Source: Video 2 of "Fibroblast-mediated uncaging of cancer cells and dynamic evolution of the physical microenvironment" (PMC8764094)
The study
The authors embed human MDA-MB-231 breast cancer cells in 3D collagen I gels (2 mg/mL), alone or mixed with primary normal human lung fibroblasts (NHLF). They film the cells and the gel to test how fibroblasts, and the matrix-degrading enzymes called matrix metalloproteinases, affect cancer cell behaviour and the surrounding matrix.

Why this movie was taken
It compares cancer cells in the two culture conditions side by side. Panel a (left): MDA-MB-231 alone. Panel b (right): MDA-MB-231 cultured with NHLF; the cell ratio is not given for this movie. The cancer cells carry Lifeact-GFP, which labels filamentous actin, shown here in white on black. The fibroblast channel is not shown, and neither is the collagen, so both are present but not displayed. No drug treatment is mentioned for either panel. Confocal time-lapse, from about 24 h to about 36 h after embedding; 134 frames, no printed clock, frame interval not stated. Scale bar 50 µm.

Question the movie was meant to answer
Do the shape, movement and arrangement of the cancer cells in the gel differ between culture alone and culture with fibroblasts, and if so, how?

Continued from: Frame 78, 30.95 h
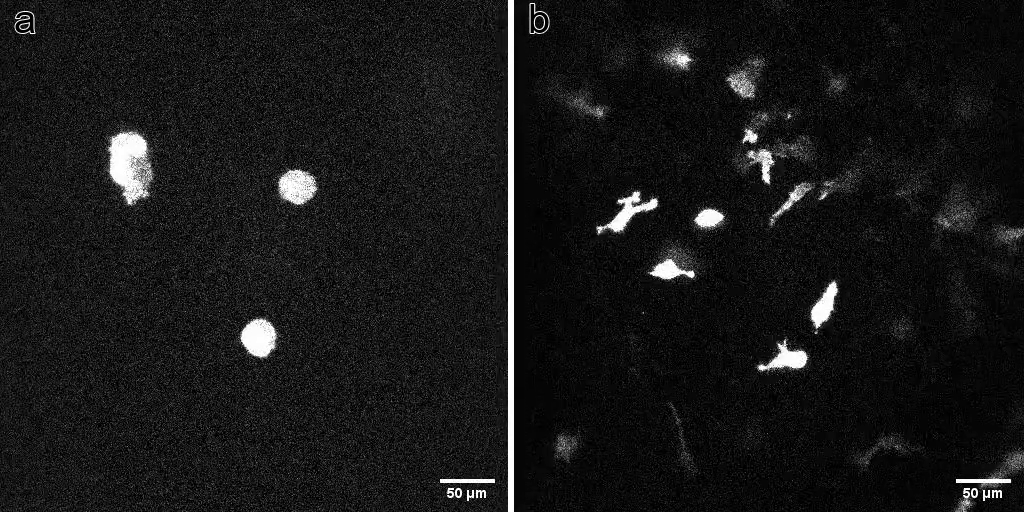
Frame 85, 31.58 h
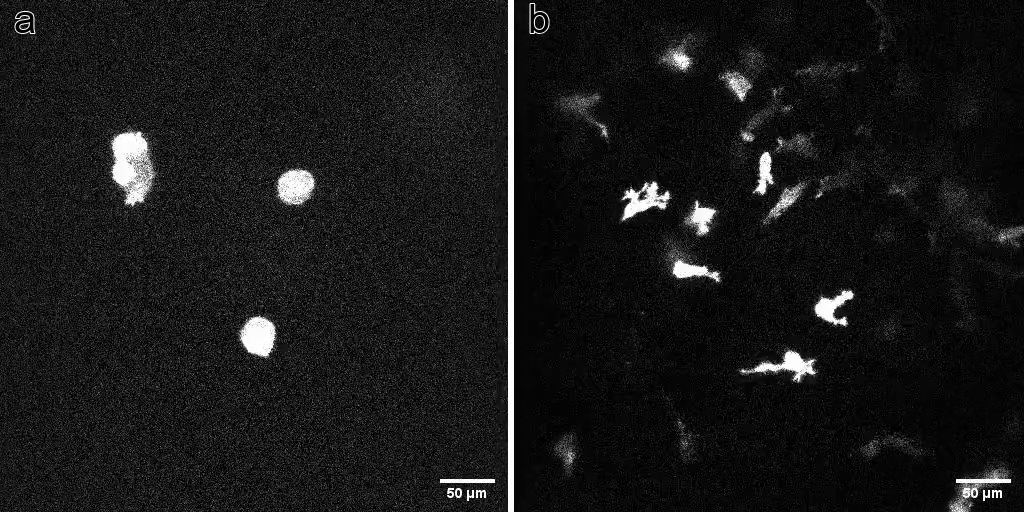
With fibroblasts, two cancer cells now convert changing protrusions into net steps because their trailing ends let go. The elongated cell keeps its long outer tail for about a quarter of an hour, then draws it in while its inner front branches into many prongs. It ends nearly 20 µm further along its old axis, closer to the rod. This supports guidance by one fibre track, which had previously yielded length without much travel. The bar-shaped cell first lengthens at both ends, then withdraws its outer end and gathers behind its inner process, shifting by about 20 µm. Actomyosin probably pulls in whichever end grips less firmly.

The T-shaped upper cell stretches its downward process further, loses its side arm and gathers into a bright spindle along that process, so this protrusion too becomes a small advance. The rod sprouts blunt prongs without moving. The outer cell grows a second arm, then resorbs it and keeps the tapered process, so its polarity holds for now, yet its body hardly advances. Its partner rounds, turns and opens into two arms facing away from it.

Alone, the clustered cells change brightness and outline slightly; none elongates or travels.

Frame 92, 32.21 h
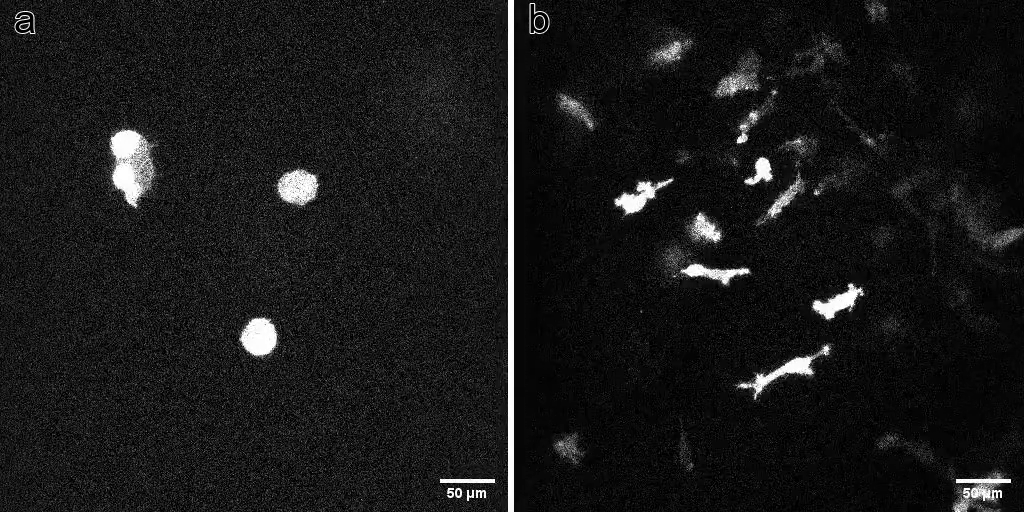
With fibroblasts, several cancer cells drop competing arms and return to a single axis, but most of this is reshaping without travel. The outer cell loses its long tapered process in about ten minutes, pivots to a slant and extends a thin arm toward its partner's side, becoming a bipolar spindle about 90 µm long. Its partner folds its two arms together and settles nearly parallel, without contact. Shared fibre alignment or strain could explain this, but the collagen is not shown.

The elongated cell withdraws most of its branched front, leaving a fork and then one thin spike, so its advance along the old axis stalls. The rod absorbs its prongs and dims, probably shifting in depth. The bar-shaped cell briefly forks its broad end, retracts that fork, then pushes its opposite process about 25 µm forward while the rear follows only partly, probably still anchored. The upper spindle parts from a hazy neighbour, gathers into a club with a small foot and is now one of the bright cells, so it joins this level of the gel.

Alone, the cluster's two brightest bodies are now of similar size and stacked, with a dimmer one along their flank. Its members have changed places, or one has divided, but none elongates or leaves.

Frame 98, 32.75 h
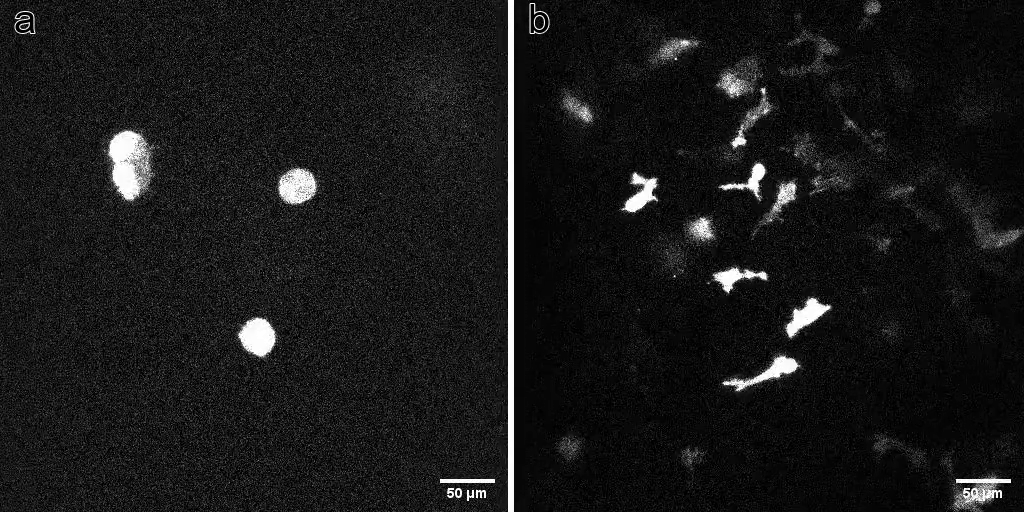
With fibroblasts, two cancer cells make clear net steps by different routes. The partner stays a compact bar with short surface prongs and travels about 30 µm down toward the outer cell's side, advancing its blunt end and drawing in the rear almost together, so long protrusions are not required for travel. The bar-shaped cell moves about 20 µm: its lagging rear retracts roughly 30 µm while the front gains about half that. This supports my reading that rear anchorage had held it back; actomyosin contraction probably drew it in once it released.

The outer cell withdraws its inner end, arches, raises a side arm for a few minutes, then becomes club-shaped, keeping its opposite tail, which advances slightly. The club-shaped upper cell grows a thin arm about 30 µm long toward the elongated cell while its body hardly moves; that cell forks, then shortens, so no contact forms. The rod extends briefly, then rounds up and stays dim beneath them.

Alone, the clustered cells withdraw their lower point, which briefly reappears; no cell elongates or travels.

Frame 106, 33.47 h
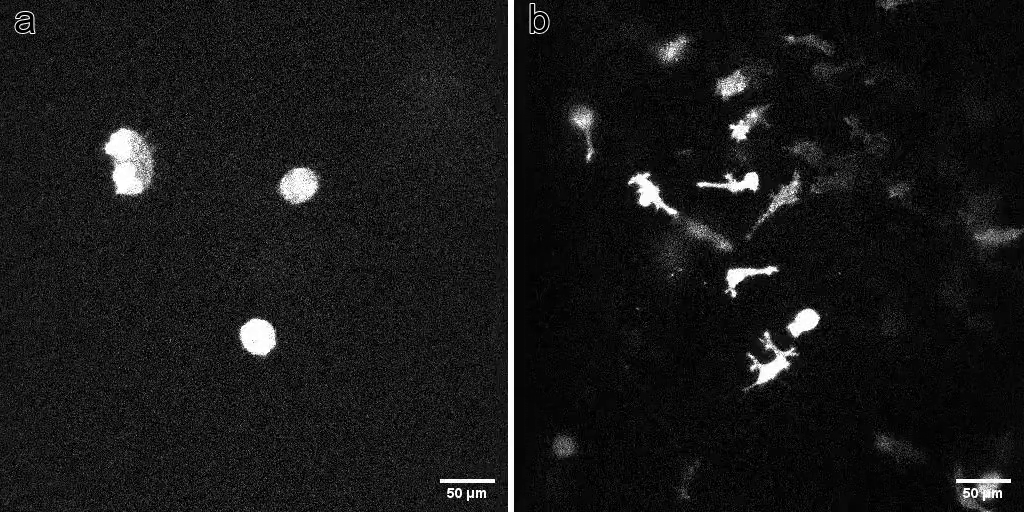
With fibroblasts, two cancer cells now line up head to tail. The rod, which had become dim and round, stretches within about 10 minutes into a blurred bar roughly 45 µm long, while the elongated cell pushes a new arm toward it. Their tips stay close or overlap on a shared slant for about half an hour. A common fibre or strain between them could align both, but their different focus means contact is uncertain.

The outer cell withdraws its tail, arches until its tip nearly meets its partner, then draws back and sprays branched arms. The partner loses its prongs and becomes a smooth oval. Contact could contribute, but its shortening began before the closest approach.

The descended upper cell's arm lengthens by about 20 µm while its body settles down toward the line of the arm, and the bar-shaped cell sprouts and withdraws rear prongs, so neither travels far. A dimmer cell extends a thin process with a bright actin tip.

Alone, the clustered cells' outline becomes lumpier; none elongates or travels.

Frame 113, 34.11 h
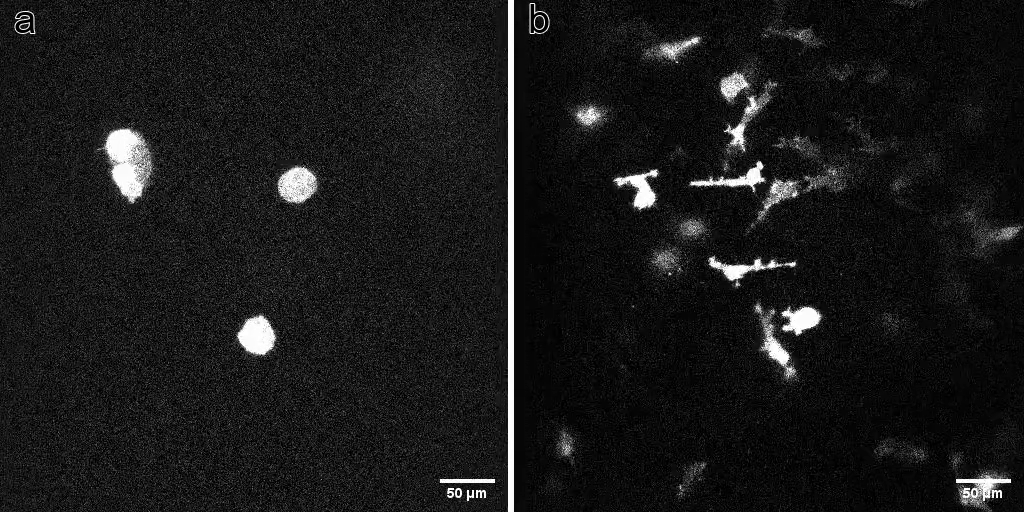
With fibroblasts, the head-to-tail pair comes apart in two steps. The elongated cell withdraws its linking arm within about five minutes, then spreads a crossbar at its opposite end. The rod keeps its slant for at least another quarter of an hour before rounding up. Its elongation therefore did not need a continuing pull from its neighbour; its own grip on the matrix probably held it until it let go.

The bar-shaped cell stretches from about 50 to 80 µm by extending both ends while its body stays put, probably because both ends are anchored. The descended upper cell's arm holds and lengthens slightly, nearly parallel to it, so a shared fibre direction is possible.

The outer cell drops its outward arm, then its side arms, and swings onto a steep axis. Its oval partner sprouts prongs toward it without travelling, so that rounding was temporary. The dimmer cell withdraws its actin-tipped process and rounds.

Alone, the clustered cells and the lower cell change outline slightly; none elongates or travels.

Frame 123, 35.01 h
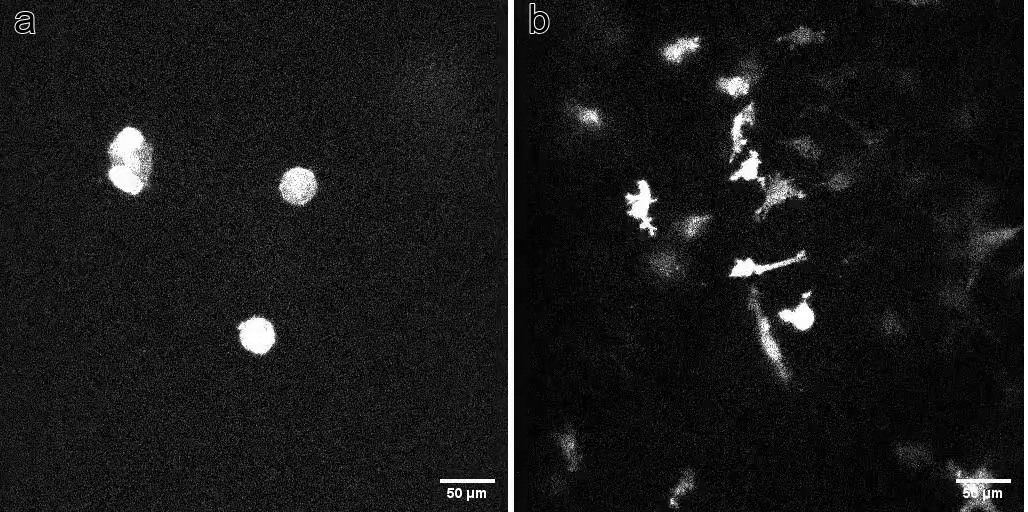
With fibroblasts, the cancer cells mostly give up long extensions rather than travel along them. The descended upper cell loses its arm toward the elongated cell within about 20 minutes, roughly halving in length, and rounds with little displacement, so the arm probably lost its grip before it could haul the body. It later sprouts prongs, and a narrow process from the cell above comes almost to its edge.

The bar-shaped cell stretches to about 100 µm, then shortens as its broad end draws in, partly re-extends and retracts again. It keeps its thin process but advances only about 15 µm, consistent with opposing anchors.

The elongated cell dissolves its crossbar and gathers about 15 µm toward its lower end. The dim rod briefly elongates again on a new slant with no neighbour's arm reaching it, supporting self-generated elongation. The outer cell shortens and re-lengthens on its steep axis, dimming, perhaps as it shifts in depth; its partner cycles prongs in place, one briefly meeting it.

Alone, the clustered cells lose their lower point and the dim zone between them changes shape; none elongates or travels.

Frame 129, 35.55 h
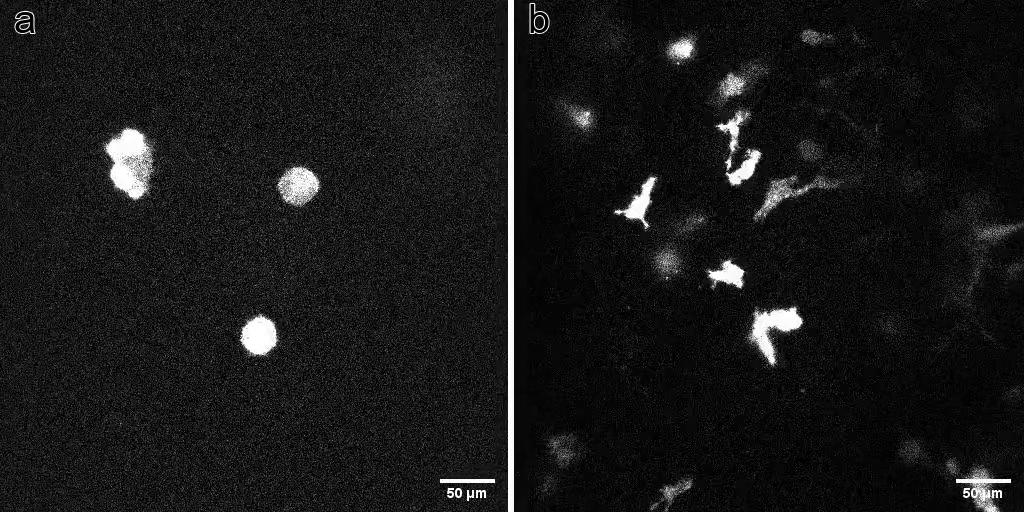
With fibroblasts, the bar-shaped cell finally loses its long-lived thin process. The tip still holds at 35.10 h, is pulled in within about ten minutes, and leaves a compact, pronged body 10–15 µm toward the opposite side. This fits opposing anchors, with the thin end giving way to actomyosin tension.

The partner withdraws its upward prong, sends a blunt arm to the outer cell and remains joined for about 15 minutes. The outer cell shortens by nearly half and brightens, probably as it enters the focal plane, which makes true contact likelier than overlap; contact has not yet triggered separation. The cell above runs its narrow process alongside the descended upper cell to its lower edge, while that cell curves in place. The rod fades almost to nothing, probably leaving the focal plane.

The elongated cell retracts its lower prong, then grows an opposite arm. A dim star-shaped cell becomes bipolar, linking visually to a hazy neighbour, so whose process this is remains unclear.

Alone, the clustered cells become lumpier; none elongates or travels.

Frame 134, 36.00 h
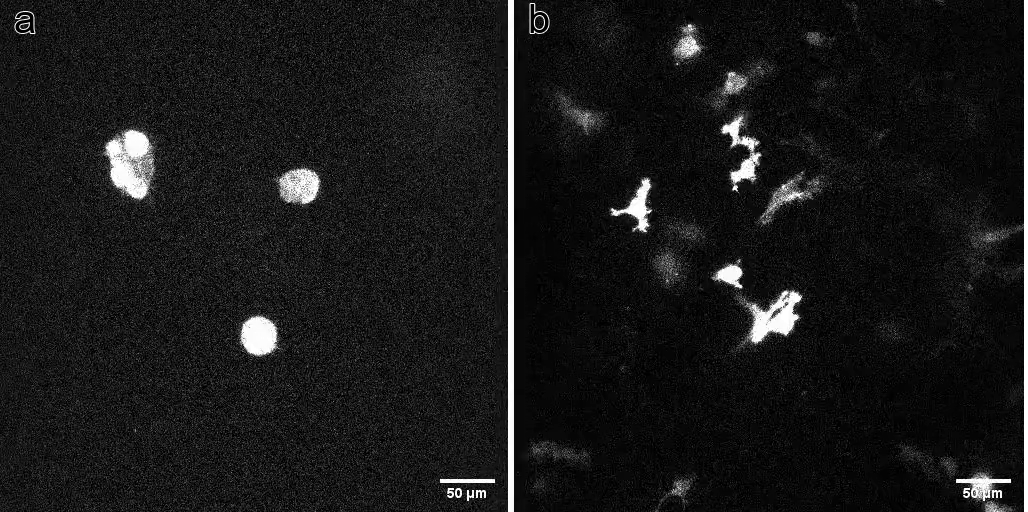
With fibroblasts, the outer cell and its partner pull together instead of separating. The steep limb of their V shortens sharply within about five minutes, and the pair becomes one lobed mass, still joined at the end, after some 45 minutes the longest of their contacts since they first parted. Narrow slits then open between bright, parallel ridges, so these are probably apposed bodies or protrusions rather than fused cells; saturation hides the boundary. A dimmer tapered process grows from the mass toward the small pronged cell above, which shortens without clear contact. Its owner is uncertain.

The cell above withdraws its narrow process from beside the descended upper cell. By 35.73 h a curved arm, probably the latter's, bridges them again and persists.

Alone, the cluster resolves into a round upper lobe, a side bulge, a longer lower body and a dim flank, so its members keep rearranging without dispersing; none elongates or travels. Across 12 h, fibroblast co-culture therefore goes with dynamic protrusions, transient contacts and intermittent steps, whereas cells alone remain rounded and their one cluster stays together. Soluble factors, proteolysis or collagen remodelling could contribute, but this movie cannot distinguish them.

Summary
To move through collagen, an MDA-MB-231 cell must extend actin-rich protrusions, grip fibres, contract and release its rear. Cancer cells alone stay rounded and in place from 24.00 to 36.00 h: no centre shifts by more than about 5 µm. Small bumps, brief spikes and a cluster whose members slide past one another show that they are active, but none becomes lastingly polarised.

With fibroblasts, many cancer cells are already irregular or elongated at 24.00 h and change shape within minutes. Apposed bodies separate by about 26 h, and the outer cell steps roughly 25 µm by 27.43 h. Around 29–30 h, cells touch, part and reorient. The elongated and bar-shaped cells each step about 20 µm by 31.58 h, the outer cell's partner moves about 30 µm by 32.75 h, and one cell comes down from the upper group between about 31 and 33.5 h. That cell grows a long arm, then loses it after 34.11 h without hauling its body along. The bar-shaped cell reaches about 100 µm near 34.3 h with little travel, then retracts its thin process by 35.55 h. At 36.00 h the outer cell and partner form one lobed mass. Grip and rear release probably determine when protrusion becomes travel.

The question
Yes, the cultures differ in shape and movement. Alone, the cells are rounded and essentially stationary throughout. With fibroblasts, many elongate, branch and take intermittent steps (27.43, 29.68 and 32.75 h). Arrangement also differs in these fields: co-cultured cells form temporary chains, pairs and contacts (27.43 and 36.00 h), whereas the one cluster alone rearranges but never disperses. Dim and round cells show that the co-culture response varies.

The movie answers clearly for shape and motility in these two fields, but only partly for arrangement, because there are few cells alone and more in co-culture. It cannot establish why: fibroblasts and collagen are not displayed, cell density differs, and one field per condition gives no replication. The difference already existed at 24.00 h, so its onset was missed. In co-culture one small speck also creeps about 3 µm/h, so the gel itself may shift slowly, but steps of 20–30 µm in half an hour, in different directions, are too fast for that.

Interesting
Elongation and travel are separable. The bar-shaped cell stretched greatly around 34.3 h while barely advancing, whereas the compact partner travelled about 30 µm by 32.75 h. Opposing anchors could explain this. I am confident of the uncoupling, less so of the cause. Imaging adhesions with fibre displacement, then severing one process by laser, would test it.

Contacts neither reliably disperse nor hold the cells. The outer cell and partner touch, part and reunite, with a long contact at 36.00 h. Shared fibre tracks or weak adhesion could bring them back. I am fairly sure of the recurrence, though focus and saturation blur some contacts. Two-colour cancer cells with collagen reflection would separate contact from guidance.

Cells alone are active but fail to polarise. In another study at the same collagen density without fibroblasts, many MDA-MB-231 cells were ellipsoidal, while a subset stayed round throughout 24 h [PMC13345270], so these few cells may not represent the monoculture. Confinement, poor adhesion or reduced health could also explain this; I am unsure which. With breast fibroblasts, co-culture raised matrix metalloproteinase secretion and blocking these enzymes shortened migration [PMC7281408], so proteolysis is one candidate here. Viability staining, then fibroblast-conditioned medium, protease inhibition or pre-remodelled, fibroblast-free collagen would distinguish these.

